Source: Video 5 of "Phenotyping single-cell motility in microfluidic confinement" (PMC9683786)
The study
The authors trap single motile algae in microfluidic droplets, track their swimming at high speed for long periods, and test how confinement, light and chemicals affect it.

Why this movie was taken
It is an example from the droplet-fusion assay. A single wild-type Pyramimonas octopus, a marine green alga with eight cilia, is held in one droplet of a pair in a doublet well. The other droplet holds 10 mM KCl with 1 µM fluorescein, used beforehand to identify it; no fluorescence is shown here. Fusion is triggered by flowing in oil with a competing surfactant (40% PFO in HFE), so fusion also dilutes the cell's medium. Brightfield, red light (610 nm long-pass filter), 20x objective. Two panels of the same doublet well play side by side: left, "Before", clock from -30.000 to -0.050 s; right, "After", clock from 0.000 to 29.950 s, with zero at fusion. The panels are therefore not simultaneous. Scale bars 20 µm.

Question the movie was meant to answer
How does the same cell move before and after its droplet is fused with one containing KCl?

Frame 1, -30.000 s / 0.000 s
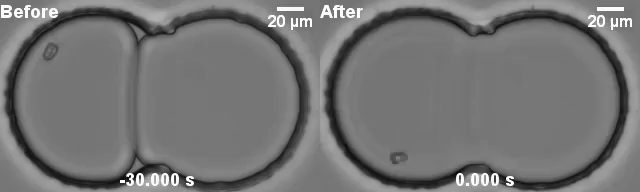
The system is a single *Pyramimonas octopus*, a marine green alga whose eight cilia arise together from a pit at one end of the cell. Work on this species describes three behaviours: stops of several seconds with the cilia nearly still; runs of about a second, driven by coordinated breaststroke beating; and shocks shorter than 100 ms, in which the beat reverses (PMC7616082). Changes in membrane potential and calcium entry probably govern switching between them.

Raising external K+ tends to depolarise a cell, which could alter this switching. Seawater already holds about 10 mM K+, though, so if the KCl droplet lacks sea salts, fusion may barely raise K+ while lowering osmolarity, Na+, Ca2+ and Mg2+. Any response could therefore reflect ionic or osmotic stress, and the PFO surfactant is another possible influence.

Before fusion, an intact interface confines the alga to the smaller droplet, where its oblong body, about 14 by 9 µm, lies near the curved edge. At time zero the interface has gone and the two droplets form one compartment. The same cell is still in its original lobe, near the edge but elsewhere along it, so it has probably not yet met the fully mixed medium. Its cilia are not resolved, and one frame cannot show whether it is swimming or resting in either panel.

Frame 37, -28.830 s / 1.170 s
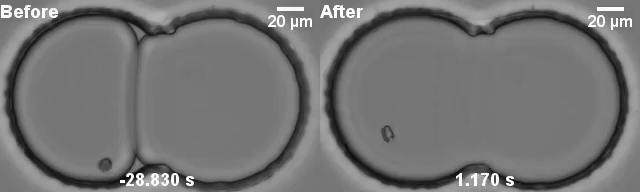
Before fusion, the alga is already in a run: its cilia drive it along the edge of its droplet, then along the interface, covering about 180 µm in 1.2 s. It speeds up from roughly 100 to over 200 µm/s, then slows at the far edge, where its rounder outline suggests it has turned nearly end-on. Following the boundary probably reflects confinement, since the curved wall keeps redirecting a cell that swims straight. A rest or a reorientation could explain the slowing.

After fusion, the same cell still swims but cannot hold a course. It heads inward for about 40 µm at up to 150 µm/s, then tumbles and doubles back, so a path of about 100 µm (85 µm/s on average) ends only about 20 µm from its start. From 0.73 to 0.87 s a faint wisp, probably a ciliary bundle, trails the body as it turns back toward the wall. Altered ciliary coordination from changing ions or osmolarity could explain this, but so could flow from the merging droplets or ordinary variation between bouts.

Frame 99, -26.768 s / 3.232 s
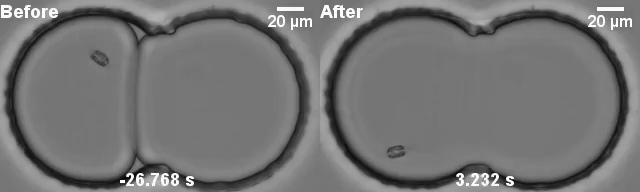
Before fusion, the alga keeps running, so its slowing at the edge was a turn and not a lasting rest. It crosses to the outer wall, doubles back, follows the lower boundary and the interface to the upper corner, then turns inward again. It covers about 300 µm in 2.1 s, typically at about 145 µm/s, with short legs above 250 µm/s and dips at turns. Sustained ciliary beating probably drives this, and the walls force frequent redirection.

After fusion, the same cell loses most of its propulsion within about a second: it falls from roughly 65 µm/s to about 30 µm/s by 2.5 s, and moves only 1-2 µm in the last 0.34 s. Its body keeps turning, from upright to crosswise, and a faint ciliary trace shows at one end from 2.8 s, so some beating may persist. The body stays elongated and intact, so gross lysis is unlikely. Small ions diffuse 100 µm in a few seconds, so the mixed medium has probably reached the cell by now. Ionic or osmotic change could have stopped coordinated beating, but decaying merger flow would also fit; a spontaneous rest fits less well, because resting cells of this species in intact droplets lie nearly still.

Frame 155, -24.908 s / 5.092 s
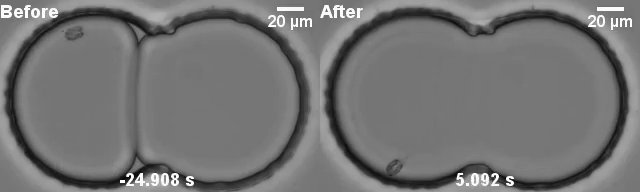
Before fusion, the alga sustains its run, covering about 300 µm in 1.9 s at a mean of about 160 µm/s. Around -26.4 s it shoots some 37 µm along the upper edge in under 0.1 s, at roughly 450 µm/s, which is full free-swimming speed for this species (PMC7616082). It then crosses its droplet at 160-190 µm/s, turns at the lower wall and follows the curved outer edge back up. The slower legs again include wall turns, so confinement seems to redirect the cell without ending its run.

After fusion, the same cell makes little headway: it creeps about 12 µm closer to the lower wall, with net progress of only about 10 µm/s. Its body still swings from crosswise through a short, rounded view to oblique, then shifts about 9 µm along the wall in the last 0.34 s. Brownian rotation is far too slow for this, so weak or uncoordinated ciliary beating, or residual flow, must turn it. Sustained swimming has stopped, but ciliary activity may persist. The intact outline argues against gross lysis, while ionic or osmotic change and surfactant remain possible causes.

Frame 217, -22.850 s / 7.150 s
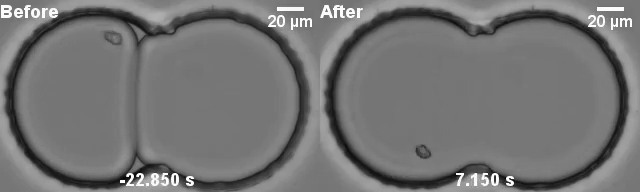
Before fusion, the alga keeps propelling itself around its droplet, covering about 330 µm in 2.1 s. It descends along the interface at about 220 µm/s, then makes a rapid out-and-back excursion at the lower wall: it ends within about 5 µm of where it was 0.26 s earlier, but swims some 45 µm in between. It then follows the outer wall at about 150-240 µm/s, briefly above 300, and crosses the upper edge toward the interface at about 120 µm/s, so its beating never visibly stops.

After fusion, the same cell shows no such recovery. It travels about 25 µm at roughly 12 µm/s in small, uneven steps, moving off the lower wall while its axis swings through upright and then looks foreshortened. Its last steps run largely across its long axis, unlike a normal run, so weak or unevenly coordinated cilia probably move it. Droplet-merging flow should have decayed by 7 s, but the passing oil could still stir the droplet. The outline stays intact; ionic, osmotic and surfactant effects remain unseparated.

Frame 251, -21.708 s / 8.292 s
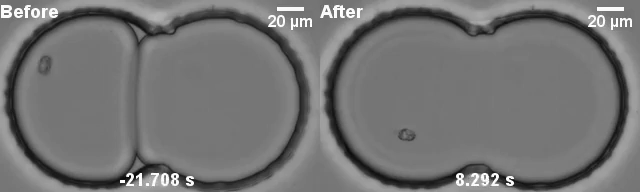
Before fusion, the alga keeps running, covering about 180 µm in 1.1 s. It descends beside the interface at about 180 µm/s, then makes little net progress while turning sharply inward, and recrosses the droplet at 75-165 µm/s. From the outer wall it reaches the upper edge at about 300 µm/s, where it appears end-on before heading back down at about 100-150 µm/s. A brief shock may have added to that leg, but an ordinary fast run would also fit, since neither its cilia nor a distinct burst is resolved.

After fusion, the same cell creeps about 19 µm on a nearly direct path inward and toward the outer wall, rising from roughly 10 to 20 µm/s. Its axis settles crosswise and its later motion runs mostly along it, unlike the sideways steps before. Weak but better-directed ciliary beating is therefore plausible, though slow flow could also carry it. This is not a recovered run, and its cause remains unresolved.

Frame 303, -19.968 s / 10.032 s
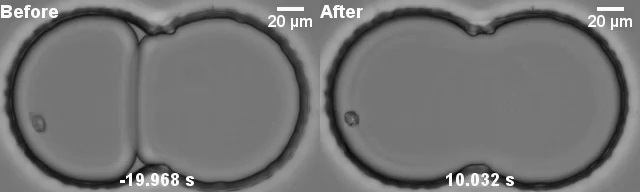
Before fusion, the alga completes another sweep of its droplet and reverses at the lower corner beside the interface, covering about 240 µm in 1.7 s. It follows the outer wall down at about 150 µm/s, slows approaching the corner, and hesitates as its axis swings round. It then leaves along the lower wall in jerks of roughly 15-25 µm, forward, back and forward again within 0.2 s. Such quick reversals resemble run-shock-run switching described in this species (PMC7616082), though no beat is resolved. Faint threads at one end at -21.368 and -19.968 s are probably cilia.

After fusion, the same cell moves about 42 µm toward the outer wall, mostly at 20-30 µm/s, peaking near 44 µm/s. Its body turns from crosswise to nearly upright while its path stays fairly direct, so the fastest step runs largely across its axis; slow flow, perhaps with uncoordinated ciliary activity, fits at least as well as directed swimming. Even side-on its body is now nearer 12.5 µm long than 14 µm, so it may be starting to shorten. It remains intact but has not resumed its earlier runs.

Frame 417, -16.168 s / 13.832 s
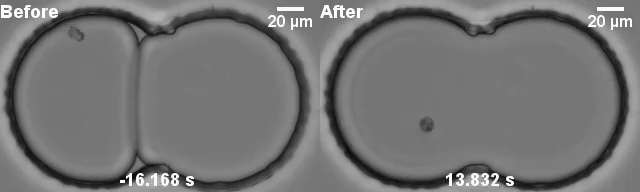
After fusion, the alga twice regains strong propulsion, each time after reaching the outer wall. At about 10.5 s it shoots some 53 µm along the edge to the lower wall in 0.14 s (about 380 µm/s), works its way back to the outer wall at up to about 115 µm/s, then at about 11.85 s covers some 40 µm in 0.12 s (about 335 µm/s). These legs match or exceed its usual pre-fusion speed and approach the free-swimming run speed reported for this species, about 430 µm/s (PMC7616082). The cilia can therefore probably still beat at full strength, which argues against paralysis. The same work shows that touching one cilium can trigger a shock, so wall contact may have set off these bursts; a brief flow pulse is less likely but not excluded.

Neither burst lasts. From 12.2 s the cell wanders inward, mostly at 20-30 µm/s, tumbling. Its outline is now about 12 µm long and nearly 10 µm wide in most views, against 14 by 9 µm before, so the cell itself is probably becoming shorter and rounder, in addition to turning.

Before fusion, the same cell keeps circuiting its smaller droplet, covering about 540 µm in 3.8 s, mostly at 75-210 µm/s. Sustained running, more than top speed, now distinguishes the two conditions.

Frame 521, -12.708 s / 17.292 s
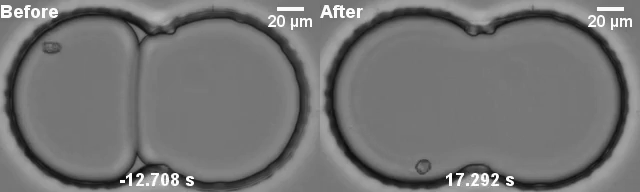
After fusion, the alga repeats its cycle of a long slow phase and a burst from the outer wall. It creeps at about 15 µm/s, and from 15.7 to 16.4 s a thread, probably a cilium or bundle, points ahead as it drifts at 15-40 µm/s. The cell then turns, and from 16.7 s the thread lies behind the body while it speeds up to about 65-100 µm/s toward the outer wall. On reaching that wall at 17.03 s it reverses and sweeps about 58 µm to the lower wall in 0.2 s, at about 290 µm/s. A third burst from the same starting situation makes a chance flow pulse less likely and supports intermittent, forceful ciliary beating, perhaps triggered by contact. At least some cilia clearly remain attached.

At the end of the burst the body is in sharp focus, moving in the plane, and still nearly round. End-on viewing alone therefore cannot explain its outline: the cell has probably rounded up, as a wall-less or flexible cell would under osmotic stress.

Before fusion, the same elongated cell covers about 545 µm, mostly at 70-290 µm/s, with one leg along the upper edge at roughly 500 µm/s near -15.4 s that may include a shock. It makes out-and-back turns but no lasting pause.

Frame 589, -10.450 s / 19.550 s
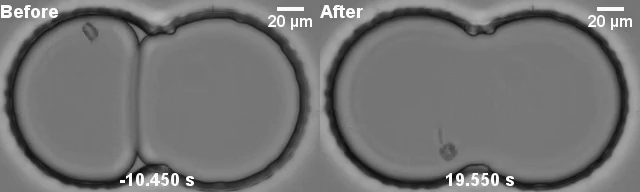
After fusion, the alga's burst outlasts its contact with the lower wall, then gives way to slow tumbling. The cell leaves the wall and covers about 31 µm in 0.4 s (about 75 µm/s), then averages only 5-20 µm/s for the next 1.9 s. Its outline is round to lobed and increasingly blurred, so it has probably moved out of focus toward the floor or ceiling as well as rounded up. From about 18.2 s a thread, probably a cilium or bundle, is visible almost continuously and swings slowly round the body, and at 19.550 s it stands about 12 µm clear. Cilia are therefore still attached and changing position, by beating or as the body rotates. Poor coordination could explain the weak progress, but thrust in depth could too, and the trigger remains unresolved.

Before fusion, the same cell still runs, covering about 395 µm in 2.3 s. It twice dashes along the upper edge at roughly 350-600 µm/s, fast enough to include a shock, and descends beside the interface at about 230 µm/s. It hesitates for about 0.3 s in the lower corner, then turns back and crosses the droplet.

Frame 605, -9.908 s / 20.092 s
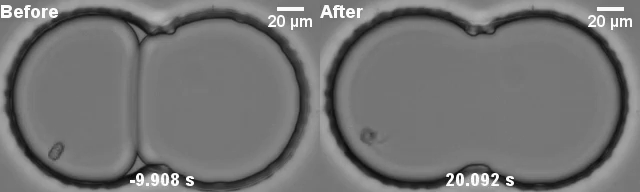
After fusion, the alga swims fast again, covering about 65 µm in 0.54 s at roughly 120 µm/s, from near the lower waist along the lower wall toward the outer wall. This fourth fast spell makes a chance flow pulse unlikely and shows that the cell can still propel itself forcefully after its medium has changed.

A thread, probably a bundle of cilia, stands to one side as the cell starts, then swings behind it and stays there, thrown into a shallow wave that differs from frame to frame. The cell is therefore probably moving body-first, pushed by trailing cilia. Normal runs in this species pull the cell with a breaststroke, whereas shocks push it backward with an undulating beat (PMC7616082). A shock normally lasts under 100 ms, so half a second of body-first swimming suggests that the cell is held in a prolonged shock-like state, perhaps by calcium entry. A slack cilium dragged while others drive the cell would look similar, and the beat itself is not resolved.

Before fusion, the same cell crosses its droplet in a nearly straight run of about 97 µm at 165-190 µm/s, moving largely along its long axis.

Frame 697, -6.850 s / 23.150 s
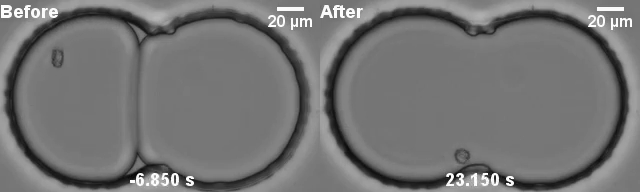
After fusion, the alga swims for longer than in any earlier spell, about 360 µm between 20.1 and 22.4 s, then stalls again. It shuttles between the outer wall and the lower waist. Toward the outer wall it moves at about 90-180 µm/s, with the ciliary thread trailing for most of each leg, so body-first swimming now recurs. Each time it meets the outer wall it pauses briefly, then rushes back along the edge: some 85 µm in 0.2 s near 20.6 s (about 440 µm/s) and about 90 µm in 0.34 s near 22.1 s (270 µm/s). Five such rushes have now followed contact with this wall, which fits a mechanically triggered gait switch; where the cilia point during the rushes is not clear. From 22.4 s it creeps at only about 10 µm/s.

The body stays round in sharp focus throughout these fast in-plane moves. At about 12 by 11 µm, it is shorter and wider than the elongated pre-fusion cell (14 by 9 µm), so true rounding is more likely than an end-on view. Treated as a spheroid, its volume is perhaps a third larger, which would fit osmotic swelling, though this estimate is rough.

Before fusion, the same elongated cell turns near the lower wall, then resumes its circuit, mostly at 50-245 µm/s.

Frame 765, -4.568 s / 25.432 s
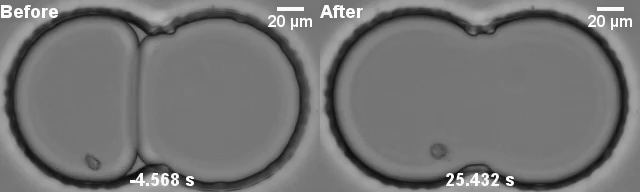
After fusion, the alga falls back into weak, poorly directed movement with no new burst. It covers about 30 µm in 2.3 s at 8-17 µm/s, first leaving the lower waist and then creeping toward the outer wall. Its outline stays round and becomes blurred, about 13 by 12 µm, with only small changes of texture, so the body is probably rounded up and partly out of focus; blur exaggerates its size and leaves the degree of swelling uncertain. Weak or uncoordinated beating, thrust in depth, or slow drift between active spells would all fit; ionic, osmotic and surfactant causes remain unseparated.

Before fusion, the same cell runs at about 55-130 µm/s along the outer and lower walls to the corner beside the interface. There it slows to 20-30 µm/s of net progress for about 0.8 s, backing away as its long axis swings round. It then leaves the corner along the lower wall at about 300 µm/s at -4.65 s. Slow reorientation therefore also occurs before fusion, perhaps with a brief pause in coordinated beating. The contrast lies in how long the cell stays slow.

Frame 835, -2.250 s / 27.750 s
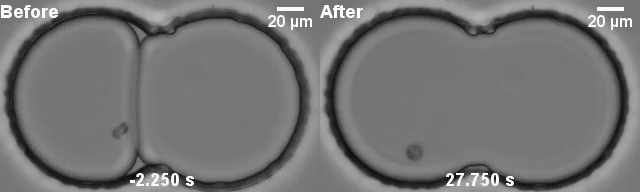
After fusion, the alga stays in its weak-propulsion state without a new burst. It creeps about 20 µm toward the outer wall in 2.3 s, at 10-13 µm/s at first, 3-5 µm/s in the middle and about 10 µm/s at the end. Its body remains round, about 12-13 µm across and slightly blurred, with no side-on elongated view for many seconds, which fits a rounded and perhaps swollen cell better than a held end-on orientation. Resting cells of this species in intact droplets keep their elongated outline, so this is not simply a normal rest. Thrust toward the floor or ceiling and slow drift remain possible, and without a beat signal quiescent cilia are not excluded.

Before fusion, the same elongated cell resumes its circuit, confirming that the corner slowing was temporary. It covers about 330 µm, mostly at 80-225 µm/s, reversing its former direction to circle past the outer wall, upper edge and interface, then turns up from the lower wall.

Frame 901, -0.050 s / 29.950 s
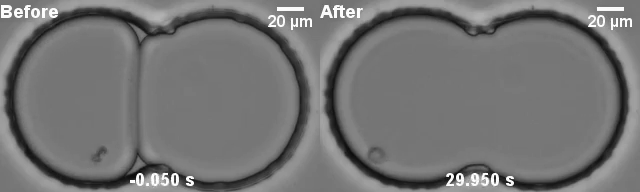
After fusion, the alga ends in its weak-propulsion state, speeding up slightly without starting a run. It creeps about 30 µm toward the outer wall at 5-15 µm/s, then reaches about 25 µm/s in the last 0.4 s. Slow flow or weak beating would fit. Its outline of roughly 12-13 µm stays round, which favours rounding and mild swelling, although defocus adds to its apparent size.

Before fusion, the same cell is still running at the end: it dips to the lower wall and turns there at about 45-80 µm/s, climbs beside the interface mostly at 60-130 µm/s, then descends at over 180 µm/s. Its elongated body shows two dark bands around a pale cleft at -1.908 s, probably chloroplast lobes.

Fusion thus coincides with two changes: nearly continuous runs give way to long slow phases with occasional bursts, and the elongated body rounds up. Impaired switching or coordination of ciliary beating, probably with osmotic stress, fits both, but one cell without a control fusion cannot separate K+ from dilution or surfactant.

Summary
*Pyramimonas octopus* swims with eight cilia. In open medium it alternates stops, breaststroke runs and shocks shorter than 100 ms, in which an undulating beat pushes it backward (PMC7616082). Membrane potential and calcium probably govern the switches.

Before fusion (-30 to -0.05 s), the alga runs almost continuously around its small droplet, mostly at 60-250 µm/s, with brief legs of about 350-600 µm/s that may include shocks. Only about 4% of its steps fall below 40 µm/s. The curved wall and interface repeatedly redirect it. Its longest slow spell, about 0.8 s in a corner near -5 s, is a reorientation, and it then runs again.

After fusion, the same cell averages about 85 µm/s while tumbling in the first 1.2 s, and sustained swimming has stopped by about 3 s. It then creeps and turns, mostly at 5-30 µm/s, and about 72% of its steps fall below 40 µm/s. Rushes of about 270-440 µm/s interrupt this at about 10.5, 11.9, 17.1, 20.6 and 22.1 s, linked from 19.6 s by swims of about 90-180 µm/s. From 22.4 to 29.95 s it only creeps. Meanwhile its body shortens and widens, from about 14 by 9 µm to about 12 by 11 µm by 23 s. It remains intact, with at least some cilia attached.

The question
After fusion, the alga changes from nearly continuous runs to long slow phases with occasional bursts. The paired frames at -22.850/7.150 s show the cell circuiting its droplet before fusion and creeping after it. The intervals ending at 13.832, 17.292, 20.092 and 23.150 s show that full-speed swimming remains possible, and the final 7 s show no lasting recovery.

The movie answers the descriptive question clearly for this cell, but the causal question only partly. A normal rest explains it poorly, because resting cells of this species in intact droplets lie nearly still and stay elongated, whereas this cell creeps, turns and rounds up. The rounding points toward osmotic stress. KCl, dilution of sea salts, surfactant and a larger compartment are still not separated, and creeping could be weak beating, thrust in depth or slow flow, because the ciliary beat is unresolved.

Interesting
1. The cell rounds up over about 20 s. It stays round in sharp focus while moving fast in the plane at 20-23 µs-scale sampling is not needed to see this, so an end-on view alone does not explain it. A spheroid estimate gives perhaps a third more volume by 23 s; later sizes are inflated by blur. Confidence is high for rounding and low to moderate for swelling. In *Chlamydomonas*, hypo-osmotic shock triggers repeated calcium rises in the cell and its flagella (PMC5111745), which could link shape and gait. Fusion with isosmotic KCl, dilute medium or seawater would test it.

2. When the cell swims toward the outer wall, as at 16.7-17.0, 20.0-20.3 and 21.2-21.7 s, a probable ciliary bundle usually trails it. This could be prolonged, shock-like backward swimming driven by calcium entry, or slack cilia dragged by others. Confidence is moderate that the bundle trails and low for the cause. Kilohertz imaging of the cilia with altered external calcium could separate these.

3. All five rushes follow contact with the outer wall and run the same way along the lower wall. Touching a cilium can trigger shocks in this species (PMC7616082), so contact may switch the gait; flow pulses are a weaker alternative. Confidence is high for the pattern and low for the mechanism. Adding tracer beads would reveal any flow.

4. The cell never enters the opened far lobe, although it reaches the waist. Reduced persistence, guidance by the curved wall or chance could explain it. Full trajectories from many KCl and control fusions would test it.

